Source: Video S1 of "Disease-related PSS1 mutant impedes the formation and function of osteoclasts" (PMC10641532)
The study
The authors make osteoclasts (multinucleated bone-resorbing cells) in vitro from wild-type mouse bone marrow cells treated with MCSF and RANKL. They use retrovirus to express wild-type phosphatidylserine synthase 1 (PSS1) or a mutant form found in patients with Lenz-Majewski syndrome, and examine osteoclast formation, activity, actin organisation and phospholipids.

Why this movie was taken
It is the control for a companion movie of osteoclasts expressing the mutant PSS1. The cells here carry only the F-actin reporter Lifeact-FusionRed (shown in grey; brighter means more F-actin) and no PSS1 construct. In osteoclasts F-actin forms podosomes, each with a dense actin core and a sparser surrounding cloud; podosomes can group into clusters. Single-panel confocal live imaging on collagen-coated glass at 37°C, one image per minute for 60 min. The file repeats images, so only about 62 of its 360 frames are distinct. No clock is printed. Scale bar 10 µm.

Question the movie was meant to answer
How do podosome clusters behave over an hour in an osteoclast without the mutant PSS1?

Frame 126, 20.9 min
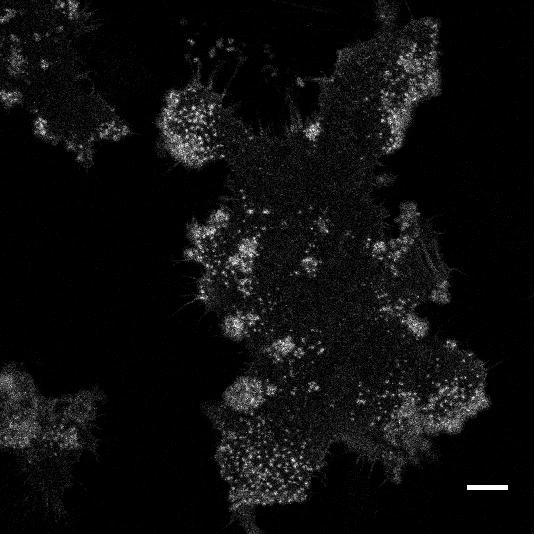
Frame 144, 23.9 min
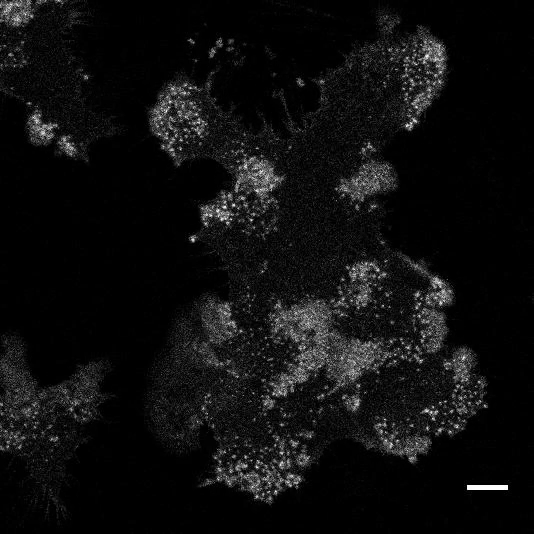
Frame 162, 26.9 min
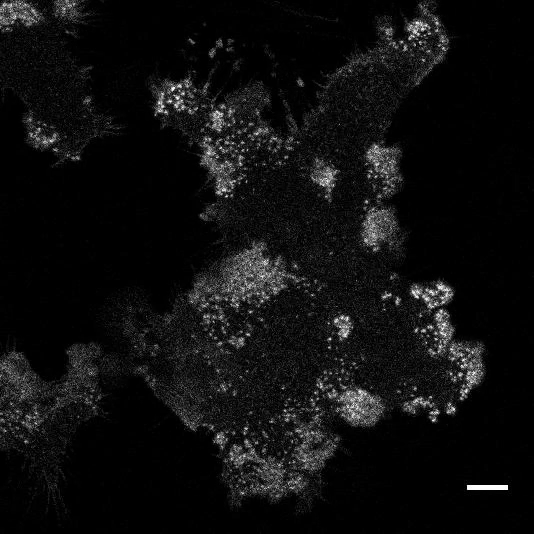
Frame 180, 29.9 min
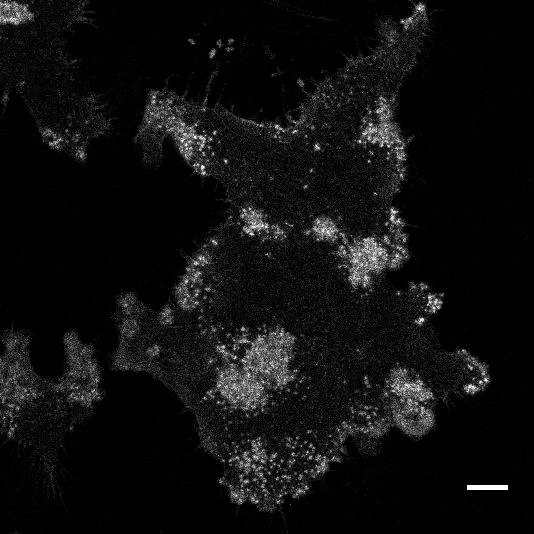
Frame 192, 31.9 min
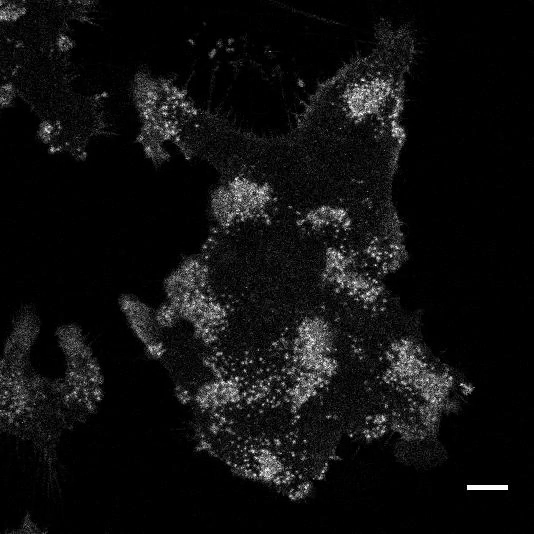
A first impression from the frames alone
Podosome clusters travel as fronts that avoid recently vacated ground, like an excitable medium. The frames show dense podosome bands advancing at about 3-5 µm/min and leaving separate, vanishing cores behind. New bursts start mostly beside spent ground: the 26.9 min cluster lies next to the start of the previous wave, and the island growing at 51-53 min takes none of the ground just left by the flank band. The notes' measurements give about 3 min of occupancy, no overlap beyond chance at 4-5 min, partial return at 8-10 min, and about four times less reassembly on ground vacated within 3 min at matched distance from a cluster. Podosome patterning in osteoclasts is usually described as clusters maturing to rings and belts. A refractory phase acting on whole clusters would be a different, quantitative description. The cause is unknown: it could be local actin or Arp2/3 depletion, an inhibitor left behind, altered lipids or integrins, or mechanical relaxation.

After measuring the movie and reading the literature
Ten-minute podosome waves in one osteoclast
In the one control osteoclast that could be measured, clusters of actin feet sweep across the cell underside, rarely re-form on ground left about two minutes earlier, and tend to return to it about 9-10 minutes later.

First, the limits. This is one control cell in one movie. No second control exists, the only measurable neighbour (45 µm2) lacks the cycle, and two tests of strict excitability gave no support: isolated births did not avoid recently vacated ground (2 of 11, 3.0 expected), and collisions showed no clear annihilation.

Within that cell the observation is real. Dense podosome bands form, move and leave scattered cores that fade. Leading edges advance a median 2.1 µm/min, and kymographs show successive slanted bands. Four minutes after a cluster, interior ground is re-occupied at only 0.36 of chance. The first reader understated the next step: at 9 min the same ground is occupied at 1.83 times chance, and at 20 min at 1.64. The power spectrum peaks at 9.8 min. The pattern survives nine segmentations and both halves of the movie, though the edge zone lacks the 9-min peak in the first half-hour. The 53-min island is a clear example: none of its ground was occupied 4-5 min before and 60% was occupied 10 min before. The 27-min cluster fits less well, returning after 7-8 min.

Is there memory in the ground, or do clusters just keep going forward? On ground 2-4 µm ahead of an advancing front, assembly is 0.053 per min two minutes after vacancy, against 0.179 on long-empty ground. At 3 min the difference is no longer clear, and within 2 µm of a front it is marginal. The first reader's 3-min, fourfold suppression therefore shrinks to about 1.7-fold under this stricter test. Memoryless discs moving in the same outline matched neither the dip nor the return in 12 simulations, although they lacked the blur of real images. A short local refractory state is the best reading. An oscillator would look much the same, and the cause cannot be told from F-actin alone.

In the mutant movie the main cluster stays put, as the paper says. That the mutation stops a wave is a lead from one cell per condition.

The source paper notes that control clusters 'repeatedly appeared and disappeared'; its stills are 30 min apart. The nearest known result is minutes-scale waves within dendritic-cell podosome clusters. What is left as new is the travelling of whole clusters and the timed return to the same ground in an osteoclast: a new case of a known kind.

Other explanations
1. Forward persistence of moving clusters without ground memory: about 0.15. For: the trailing edge is trivially empty; suppression within 2 µm of fronts is marginal. Against: the 2-4 µm front test, no recurrence in 12 simulations.
2. Edge protrusion cycles or fixed favoured sites: about 0.07. For: sites differ in propensity and lobes move. Against: the cycle is clearest >6 µm from the edge.
3. Segmentation delay from blur and hysteresis: about 0.05 for the whole effect, but it probably contributes to the 1-min bin, which S2 shares. It cannot give a return at 9 min, and the dip remains without hysteresis.
4. Bleaching, drift, repeated frames: under 0.02.
5. Competition for a shared actin pool or fixed podosome lifetime alone: about 0.06. For: occupied fraction is steady. Against: neither by itself gives site memory or recurrence; a local pool would be a form of the main explanation.

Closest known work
NEAREST: PMC10202956, opened by passages. Podosome cores in dendritic-cell clusters oscillate over several minutes and form radial or random waves, explained by actin diffusion and myosin. Same: minutes-scale podosome waves. Left as new: in an osteoclast whole clusters assemble, travel and vacate, with measured delayed re-entry and a 9-10 min local return.
Others opened by passages: PMC3206032, U2OS adhesive F-actin waves at 1.6 µm/min, stated to be distinct from podosomes. PMC5979552, review proposing actin waves build the osteoclast sealing zone; sporadic multidirectional actin flow in podosome clusters. PMC12111861, review: macrophage rings with a 166 s period and 2.4 µm/min; adhesive waves cycling in 7 min; podosomes in osteoclast-like cells lasting about 2 min. PMC7140849, wave and podosome model, citing osteoclast rings expanding 1-2 µm/min with decay on the inner side. PMC1779809 and PMC3457939, clusters to rings to belts. In none of these passages did I find a travelling-cluster period or refractory measurement in osteoclasts.
Not opened: PMC5708734, PMC5070766, PMC9255968, PMC5062568. The primary osteoclast ring papers cited there were not read, so absence from print is not established.

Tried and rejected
Births apart from any cluster: 2 of 11 on ground vacated within 3 min, 3.0 expected, so no support. Collisions: ground filled between two clusters emptied about as fast as single-front ground (33% against 43% left at 2 min, 20% against 15% at 3), no clear annihilation. Phase singularities, 1-10 of each sign per frame, are not claimed as spirals. S1 neighbour: no 9-min peak. S2: its steady ratio is dominated by a fixed cluster, so it does not test mobile clusters; its detrended intensity does dip at 4 min (-0.13 to -0.22), so that dip alone is not specific to S1, but it shows no 9-min peak. 45% of S2 interior pixels also have a nominal 7-13 min spectral peak, against 89% in S1. The S2 left cell recurs near 20 min in 135 µm2, not interpreted. No further test could be run within the call limit.

